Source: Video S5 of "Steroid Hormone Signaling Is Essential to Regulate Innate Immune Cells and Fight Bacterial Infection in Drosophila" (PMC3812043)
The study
The authors ask whether the steroid hormone ecdysone, which controls metamorphosis in Drosophila, acts directly on hemocytes, the fly's macrophage-like blood cells. They compare control animals with animals whose hemocytes carry a blocked ecdysone receptor, looking at cell shape, movement and immune activity.

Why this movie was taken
It is an example of the live assay in which bacteria are injected into prepupae. This animal is a control (HmlΔ-Gal4 driving GFP, no receptor block). Hemocytes are green (GFP); live E. coli are red (RFP), and red over green can look orange or yellow. By the methods, bacteria were injected about 1 h 30 min after puparium formation and imaging began about 20 min later. Cells are filmed through the cuticle of the intact prepupa by confocal microscopy (40x oil objective). Single panel, 31 frames, one every 15 s, about 8 min in all. No clock or scale bar is visible in the first and last frames.

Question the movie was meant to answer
How do hemocytes and injected bacteria behave towards each other in the living prepupa over these minutes?

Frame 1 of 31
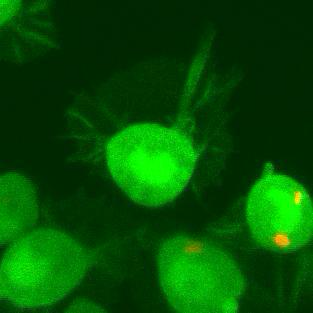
Hemocytes here are plasmatocytes, the fly's macrophages, expressing cytosolic GFP from HmlΔ-Gal4 inside an intact prepupa. They patrol with actin-driven protrusions, bind microbes through surface receptors, wrap membrane around them and digest them in phagosomes that acidify and fuse with lysosomes. The study asks whether ecdysone, which surges around pupariation, acts directly on these cells to make them motile and phagocytic; this control animal, with its receptor intact, shows the unblocked behaviour.

About 20 minutes after injection, the cells are already spread and handling bacteria. The central hemocyte has a thick, rounded body, brightest in the middle where the nucleus probably lies, and pushes out a very thin, fan-like lamella stiffened by rib-like, probably actin-bundled, extensions and one long, stout process. It carries no obvious bacteria. The hemocyte to its lower right holds two RFP signals within its outline, one rod-like and one a larger clump, and the neighbour below holds a fainter one. These E. coli are probably engulfed, though a single view cannot exclude bacteria stuck to the surface above or below. I see no clearly free bacteria, so capture seems to have begun before filming; whether the lamellae catch more is the open question.

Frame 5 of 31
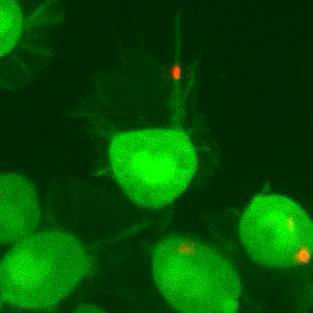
The central hemocyte appears to have caught a bacterium on its long process, so capture is still under way and free E. coli do reach these cells. After about 30 s two sharply visible bacteria appear, one beside the central cell body and one among the lower cells, with a fainter, smeared RFP signal at the far tip of the long process. None is still at its spot 15 s later, as expected if hemolymph flow or swimming carries them past. By then one bacterium lies on the process; it may be the one from the tip, but the interval is too long to tell. It remains there in the next frame, slightly closer to the body, while the process thins and swings toward the lamella. Receptor-mediated adhesion probably holds it; retraction or actin flow may draw it in, but engulfment is not shown.

The lamella meanwhile sheds side ribs and forms fine spikes at its front, probably through actin turnover, sampling new space around a nearly stationary body. In the lower-right hemocyte, both bacteria shift within the outline as the cell moves, consistent with internal cargo in a rolling or reorganising cell. The rod fades while the clump does not, more likely because it turns or moves in depth than because it is digested.

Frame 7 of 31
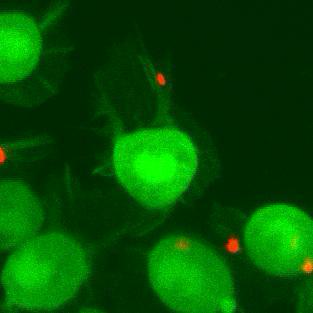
A free bacterium apparently travels past the cells and ends up beside the lower-right hemocyte. The curved string of RFP spots that appears for one frame is probably a single E. coli caught again and again as the microscope stepped through depth. Its path covers nearly three cell-body widths within 15 s, through flow or swimming. Spots cluster near the cell's faint lamella, and one bacterium lies close by in the next frame, suggesting it slowed or was caught there; lasting adhesion is unproven.

The central hemocyte keeps hold of its bacterium. The rod tilts and moves with the process as this swings over the lamella and its far end recedes, which strengthens the case for attachment. Inward transport is slight, and engulfment is not yet visible.

The upper-left hemocyte advances into view behind its ribbed lamella while its neighbours hardly move, so this is its own movement, by crawling or by sliding on a loose attachment. Below it, another bacterium lies beside newly visible thin extensions, possibly a further contact.

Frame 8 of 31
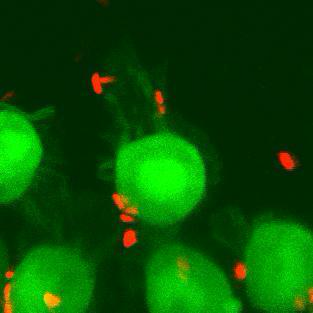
A fresh wave of E. coli reaches the hemocytes within 15 s, probably delivered by hemolymph flow. A T-shaped pair now lies at the edge of the central cell's lamella, a chain runs along its rear flank, and other bacteria lie on or beside the lower-left neighbour. Some may be one moving bacterium scanned repeatedly, and those overlapping a cell body need not be inside it.

The central hemocyte now shows clear inward transport: its captured rod lies about a fifth of a cell diameter nearer the cell centre than 15 s before. Retraction of the process or rearward actin flow could do this. The second RFP spot just behind the rod is probably the same bacterium caught twice, because the cargo in the lower neighbour is doubled too, by nearly the same step that the cells themselves make. The bacterium beside the lower-right hemocyte now touches it and has shifted with it, favouring adhesion.

All these cells jump the same way at once, by an eighth of a cell diameter or more, so the tissue or whole animal probably moved, and the same movement may have stirred the hemolymph that brought the bacteria. A hemocyte at the left lies more than one body width from where the upper-left cell was; if it is the same cell it was carried, since crawling would be too slow.

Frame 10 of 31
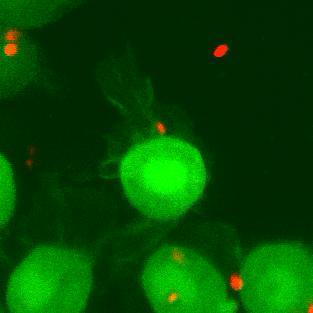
The central hemocyte is hauling its catch in. The bacterium on its process approaches in two steps of 15 s and now lies at the base of the lamella, almost touching the thick cell body. That is roughly a third of a cell diameter in 30 s, probably through rearward actin flow or retraction of the process. It appears as a single rod again in both frames, as expected if the doubling before was one bacterium caught twice. Engulfment is not yet shown. In embryos, fly macrophages can likewise stay in place and use filopods to grasp debris and draw it back into the cell (PMC7262594).

Most other encounters failed. The T-shaped pair, the chain at the rear flank and the bacteria around the lower-left neighbour were all gone within 15 s, so they were swept out of the imaged volume, and the bright signal over that neighbour was probably not internal. Proximity alone therefore does not secure capture. By contrast, the bacterium on the lower-right hemocyte stays at its edge as the cell shifts, supporting adhesion.

The central lamella narrows into a paddle while flank spikes become a loop, probably continuing membrane ruffling. Another hemocyte carrying two RFP signals drifts in at the upper left.

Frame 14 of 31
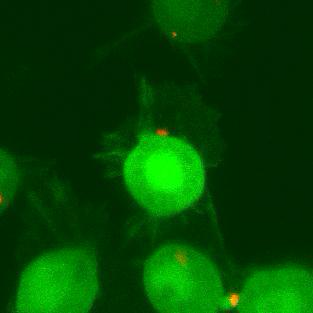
The central hemocyte appears to be moving from hauling its bacterium to docking it. Over the minute the rod turns from steeply tilted to lying flat along the cell body, a position that gives receptors more surface to bind. Meanwhile the paddle collapses into a thin strand and shortens, thick cytoplasm bulges at its base, and a broad, faint lamella spreads beyond the rod. Actin is probably being redeployed, but the rod still sits at the edge, so engulfment is not shown. From its opposite side a thin process now spans to the right-hand lower hemocyte, ending just above the other captured bacterium; which cell made it is unclear.

That bacterium, between the two lower hemocytes, comes to overlap GFP at the tip of a stubby protrusion from the left-hand cell. This may be an early phagocytic cup or a handover between cells, though simple overlap in depth is possible. A bright RFP signal seen over the left-hand cell for a single frame is gone 15 s later, so it was probably a bacterium passing above or below. The dim one moves with the cell, favouring internal cargo.

Free bacteria still pass uncaught, while the lower-left hemocyte's ribbed lamella sweeps sideways.

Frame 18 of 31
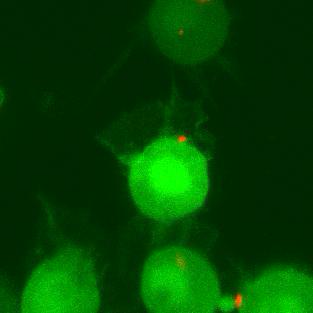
The central hemocyte keeps its bacterium bound but has not visibly swallowed it: over this minute the bacterium slides a short way around the rim and looks more compact, perhaps turned end-on. Engulfment is therefore slower than capture, or stalled. Elsewhere the cell remodels quickly: the flank spikes give way to a broad, thin fan within about 45 s, while the lamella beyond the bacterium crumples, suggesting that actin-driven protrusion is being shifted to another sector.

Between the lower hemocytes, the other bacterium loses its overlap with the stubby protrusion and lies between its swollen tip and the right-hand cell. That weakens my phagocytic-cup reading; both cells may be contacting it.

A dim hemocyte with a large RFP clump appears for one frame, probably a loosely attached or circulating cell carried by hemolymph with clustered bacteria. The left-edge hemocyte also drifts past with its clumps. In the upper hemocyte, a small spot goes from near the rim to well inside the outline as the body advances, through uptake, rolling or simple overlap.

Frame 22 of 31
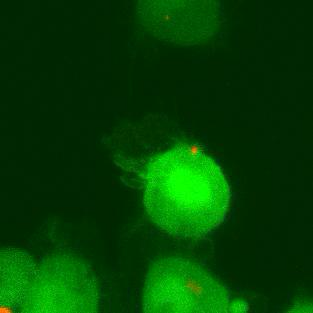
The central hemocyte now appears to be starting to engulf its bacterium. Over the minute, thick GFP-filled cytoplasm rises into a low cone around it. The bacterium moves only slightly toward the cell centre, but ends partly surrounded by GFP rather than perched on the rim. The study's own depth reconstruction of this cell (Video S6), which matches the moment 15 s earlier, places the bacterium at the rim about halfway through the cell's depth, with GFP beside it in every view. So it is not merely lying above or below the cell. Actin probably drives a phagocytic cup; closure is not shown. Nearby spikes shrink and the opposite flank folds into loops, probably ruffles.

Between the lower hemocytes, the stubby protrusion rounds into a bead after losing the bacterium, which stays by the right-hand cell until both drift out of view. A cup or completed handover is therefore unsupported.

The upper hemocyte keeps its small spot, but a large clump slides across its outline and vanishes within 15 s, suggesting passage above or below it. One hemocyte appears as a flattened streak, probably swept past during the scan, and a free rod also passes uncaught: flow continues around the attached cells.

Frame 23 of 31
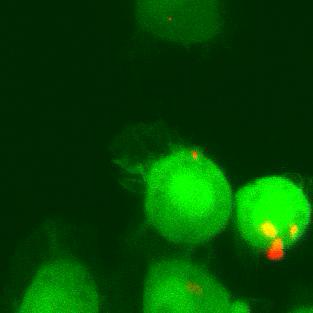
A heavily loaded hemocyte arrives beside the central cell within 15 s, showing that other blood cells in this animal have already gathered far more bacteria. It was absent one frame earlier and is about one cell diameter wide, so hemolymph flow probably carried it in; crawling would be too slow. It is compact and round, with only small, thin loops of membrane on its far side, as expected of a circulating or loosely attached cell. Two RFP signals overlap its GFP and are probably engulfed, whereas a larger clump straddles its edge, with the outer part free of GFP. That clump may be only partly wrapped or merely stuck on.

The central hemocyte makes no clear progress: its bacterium shifts with the cell and stays just at the rim, supporting firm attachment but not cup closure. The lower neighbour's dim signal keeps its place in a cell that hardly moves, while the clump-bearing hemocyte at the lower left has gone, probably carried off.

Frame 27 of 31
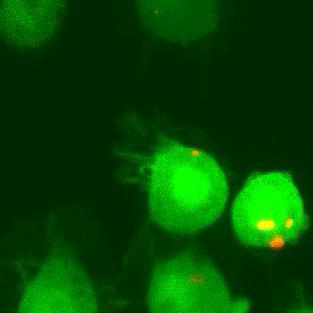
The central hemocyte is slowly taking its bacterium under its edge. The rod no longer sits on the rim: through most of this minute it lies just inside the thick cell body's outline, by about a twentieth of a cell diameter, and ends nearer the nucleus with more GFP over it. The cone of cytoplasm meanwhile shifts toward the lamella and the rod turns parallel to the rim, so the cup may be closing over it as the cell edge reshapes; closure is not shown. Flank loops open into straighter spikes.

The newly arrived hemocyte has stopped alongside, but uptake of its exposed clump is not established. The outer, GFP-free part is gone after 15 s, and the cell's total RFP falls by about a quarter with it, so that part may have detached or left the imaged volume rather than been drawn in. What remains sits at the edge, slightly more overlapped by GFP, which a small roll could explain. The larger inner signal turns while staying inside, as expected of cargo. Membrane loops on the far side give way to blunt, GFP-filled corners, so the cell is probably beginning to adhere and spread.

The lower-left neighbour pushes cytoplasm into a pointed extension. No free bacteria are evident, though another hemocyte arrives at the upper left, so transport continues.

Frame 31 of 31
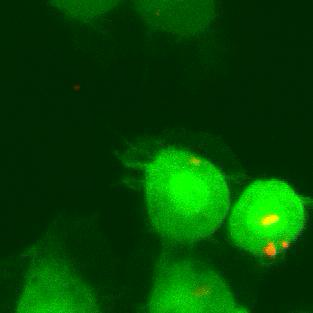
The central hemocyte now gives the strongest sign of uptake. Its bacterium, caught on a process early in the movie, sinks further beneath the edge, with GFP-filled cytoplasm beyond it: it ends about 15% closer to the nucleus than a minute before, and its peak RFP falls by over a third. Dimming could reflect deeper burial, turning, bleaching or an early change in the phagosome; nothing here separates them. Probably the phagocytic cup has nearly or fully closed, some six to seven minutes after capture, although cytoplasm spreading above or below could look similar. A broad, thin lamella fans out again over this sector, so the cell keeps probing.

In the loaded hemocyte, the small "inner" signal slides to the rim within 15 s, and the clump bulges out again before ending at the edge, while the large signal moves toward the centre. These opposing shifts suggest rolling, so only the large signal is probably internal. Faint membrane reaches past the clump, perhaps starting to wrap it.

Faint RFP specks, at new places in each frame, pass beyond the lamellae uncaught, probably bacteria or fragments at the edge of the imaged depth: contact, adhesion and engulfment remain separate, selective steps.

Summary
Plasmatocytes act as anchored traps in moving hemolymph: they extend thin lamellae and processes, bind passing bacteria, draw them in and slowly wrap them. At the start, some cells already overlapped RFP signals, probably bacteria taken up in the 20 minutes since injection. By 45 s the central hemocyte held a bacterium on its long process. At 1 min 45 s many E. coli swept past as the cells jumped together, and most were gone within 15 s. The held bacterium reached the lamella base by 2 min 15 s and lay against the cell body by about 3 min, probably through retraction or rearward actin flow. It stayed on the rim for about two minutes while protrusions were remodelled around it. From about 5 min GFP-filled cytoplasm rose beside it and it began to sink beneath the edge. At 5 min 30 s a loaded hemocyte arrived, probably carried by flow, and stopped alongside. By 7 min 30 s the central cell's bacterium lay clearly inside its outline, about a third closer to the nucleus than while on the rim, and dimmer, suggesting nearly or fully complete uptake.

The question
The movie answers partly. Hemocytes keep probing, and they capture bacteria that come to them rather than visibly chasing them. Frames 4–14 show capture and inward transport clearly, assuming the same bacterium is followed throughout; frames 21–31 suggest its engulfment. The study's depth reconstruction (Video S6), which matches frame 21, places the bacterium at the rim halfway through the cell's depth with GFP beside it, so at that time it was partly embedded, not just above or below. Frame 8 and the losses by frame 9 show that most bacteria passing close by escape. Free bacteria are carried by flow or swim; the movie cannot separate these. Closure of the phagosome, killing and digestion are not shown, because the frames apparently flatten a depth stack and so cannot by themselves exclude overlap. One control animal also says nothing about ecdysone, which needs receptor-blocked animals.

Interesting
1. The bacterium was bound within one 15 s interval and hauled in over about two minutes, but then waited about two minutes on the rim and took over two more to sink in. Cup formation, rather than binding, may be the limiting step. I am moderately sure of the delay, less of its cause. Embryonic fly macrophages also use filopods to draw debris back (PMC7262594). Test it with a hemocyte actin reporter, a membrane marker and fast z-stacks over many captures.

2. One bacterium was held by a process, while others at the lamella and flank left within 15 s. Receptors may be concentrated on processes, or those bacteria may have passed at another depth. Confidence is low. Test it by tagging Eater and NimC1 and comparing retention per contact in three dimensions; both must be removed together, since loss of either alone leaves E. coli uptake normal ex vivo (PMC6852320).

3. Bacterial load differed greatly between cells: the late arrival carried several signals, while the central cell held one. Mobile cells may meet more bacteria, or clumps may inflate the load. The difference is clear here, its cause a guess. Test it by tracking photoconverted hemocytes and using pH-sensitive bacteria to separate internal from attached cargo.

